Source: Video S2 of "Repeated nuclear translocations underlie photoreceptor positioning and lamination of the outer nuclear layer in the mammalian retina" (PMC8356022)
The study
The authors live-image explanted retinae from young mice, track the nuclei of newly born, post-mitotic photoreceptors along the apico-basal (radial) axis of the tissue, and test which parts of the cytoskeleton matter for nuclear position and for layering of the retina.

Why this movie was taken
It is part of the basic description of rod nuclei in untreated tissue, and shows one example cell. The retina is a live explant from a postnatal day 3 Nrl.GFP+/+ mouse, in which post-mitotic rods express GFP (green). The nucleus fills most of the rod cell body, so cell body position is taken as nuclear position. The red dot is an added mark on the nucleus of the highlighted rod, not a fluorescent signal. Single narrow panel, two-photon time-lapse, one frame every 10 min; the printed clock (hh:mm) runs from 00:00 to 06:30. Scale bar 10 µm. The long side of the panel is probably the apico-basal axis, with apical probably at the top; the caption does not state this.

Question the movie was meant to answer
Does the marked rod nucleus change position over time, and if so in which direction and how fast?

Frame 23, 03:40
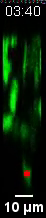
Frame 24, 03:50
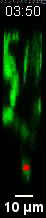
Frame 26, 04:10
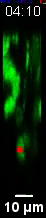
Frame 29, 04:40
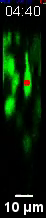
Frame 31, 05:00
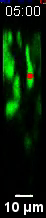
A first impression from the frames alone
The nucleus swerves around a neighbour in its path, then makes its fastest step once past it. Seen: by 04:10 the marked soma has shifted roughly 3 µm sideways and lies against the dim soma, which stays in line with the apical strand. By 04:20 the marked soma is well above that neighbour and tilted, and by 04:40 it is back in line with the strand. The slow approach ends in contact, and the roughly 19 µm step follows immediately. Inference: the slow, reversible phase may be a nucleus under apical load but held up by packed somata, with the sprint a release from an obstacle. No switch of motor would then be needed. Note 9 recorded the sideways shift, but no note joined the detour, the return to the axis and the timing of the sprint. The dim soma sinks about 4 µm as it is approached, as expected if it was pushed aside. This is one event at 10 min sampling.

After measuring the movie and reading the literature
Rod nucleus sidesteps once; sprint release not supported
One young rod's nucleus shifts about 3 µm sideways and back as it passes another rod in the image, but it seems to speed up before reaching that cell, so this single event does not support the idea that its sprint was released by clearing an obstacle.

First, the limits. This is one event in one cell. The decisive tests could not be run: depth of the two somata, all nuclei labelled, faster sampling, and many rods.

A newborn rod keeps its apical process anchored while its nucleus moves up and down. Here the nucleus hovers deep, creeps upward, then sprints. The first reader proposed that a neighbouring rod held it and then released it.

The sidestep is seen. The dot moves 3.4 µm left between frames 25 and 26 and is back by frame 29. The soma moves with it, while the field shifts by at most one pixel sideways. The largest step, 18.9 µm, follows the side-by-side frame.

The proposed order is not supported. In the slow, reversible phase (frames 1-16) the cells were 28-39 µm apart. At frame 25 a dark gap of about 6-7 µm remains. From frame 23 to 26 the nucleus rose 13.1 µm, or 11.9 µm against the apical edge, above the authors' threshold of 10 µm in 30 min. So it seems to accelerate before clearing the neighbour.

That last point has evidence against it. A bright soma on the left climbed too, and against it the rise is only about 4.8 µm; the soma on the right and the apical edge did not follow. Over half of the rise is one 7.3 µm step, only slightly above dot noise. Contact could have begun within that interval. The neighbour sinks 4-5 µm as it is passed, as a push predicts, though it had already sunk about 16 µm with the marked nucleus far away.

Other movies give four rapid runs in two films, and 0 of 4 shows a sidestep with return. In mmc6 a rod hovers, then takes steps of about 3, 12, 20, 4 and 7 µm, under 1 µm sideways; it slows beside a grey soma, which fits either crowding or arrival. In the cone film one run moves about 4 µm sideways along its slanted process. None tests passing a labelled soma in the path.

The paper appears to print this event in Fig. S1C without comment, reports little or no lateral movement and leaves neighbour cues to future work. Rapid events become rare when dynein is impaired (Table S1). The nearest opened paper, PMC11659106, already treats nuclei as obstacles to apical movement in brain progenitors.

Verdict: a real, small sidestep in one rapid run. Its cause, the contact and the motor are untested in this cell. Release by the visible neighbour is unlikely but not excluded.

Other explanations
1. Steric detour that does not set the timing: the nucleus skirts the dim soma in 3D. For: reversible shift at the right height, tilt at frames 27-28, sustained 4-5 µm sinking. Against: depth not shown; the shift persists at frame 27 when the nucleus is 14 µm above that soma. Overlaps the best explanation; about 0.45 as an account of the sidestep.
2. Obstacle release by the visible neighbour. For: 18.9 µm step after the side-by-side frame; early acceleration depends on reference. Against: gap at frame 25, 28-39 µm separation during the slow phase, similar profile in mmc6 without a sidestep. Table S1 shows rapid events fall from 0.3 to 0.0 with ciliobrevin D and 0.4 to 0.1 with Dync1h1 knockdown; this shows the motor is needed but does not exclude an obstacle. About 0.12. Release by unlabelled nuclei: untestable here.
3. Local tissue movement carrying part of the rise: the left-hand soma climbs 8 px at 25-26. Against: apical edge still, right-hand soma lower by 3 px, dim soma sinking. About 0.1, and it cannot give the 18.9 µm step.
4. Identity swap at frames 26-27. Against: both somata are resolved in frame 26, the marked one brighter though deeper; the dim one keeps its brightness, 74-79 before and 64-69 after. About 0.07.
5. Dot misplacement: the soma centroid excludes it for the sidestep. About 0.03.

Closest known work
Nearest opened: PMC11659106 (passages), mouse telencephalic progenitors: apical nuclear movement slows and pauses more where nuclei are denser; other nuclei are called the major obstacle, and passing was assessed. Same: crowding as resistance to apical movement. Differs: cycling progenitors and populations. Left as new here: one uncommented sidestep in one post-mitotic rod, with no demonstrated cause.
PMC8356022 (source, opened): dynein-1-dependent rapid apical runs, slow basal drift.
PMC7538155 (opened, passages): zebrafish retina; crowding shapes nuclear diffusion, but speeds of neighbouring nuclei did not correlate, even 2 min apart.
PMC9376816 (opened, passages): fibroblast nuclei bypass slender posts without being impeded, in vitro.
PMC4309187 (opened, passages): review of nuclear traffic.
PMC6627020 (abstract only): cancer cells accelerate at pores by nuclear recoil; nearest to 'release', different system.

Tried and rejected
Sideways drift: rejected (at most 1 px). Axial drift: not fully removed; the result depends on the reference. Identity swap: disfavoured. Automatic soma tracking in frames 8-19 was captured by the scale bar, so dots were used. The dim soma's centroid in frame 26 is biased by overlap, so frames 27-29 were used. Withdrawn from my first draft: that no cone run moved sideways (the second did, about 4 µm), that mmc6 had no soma near its path (a grey one lies beside the upper process), and that the second dim soma proves superimposed depths. Peak values for that soma in a check are contaminated by its bright neighbour.

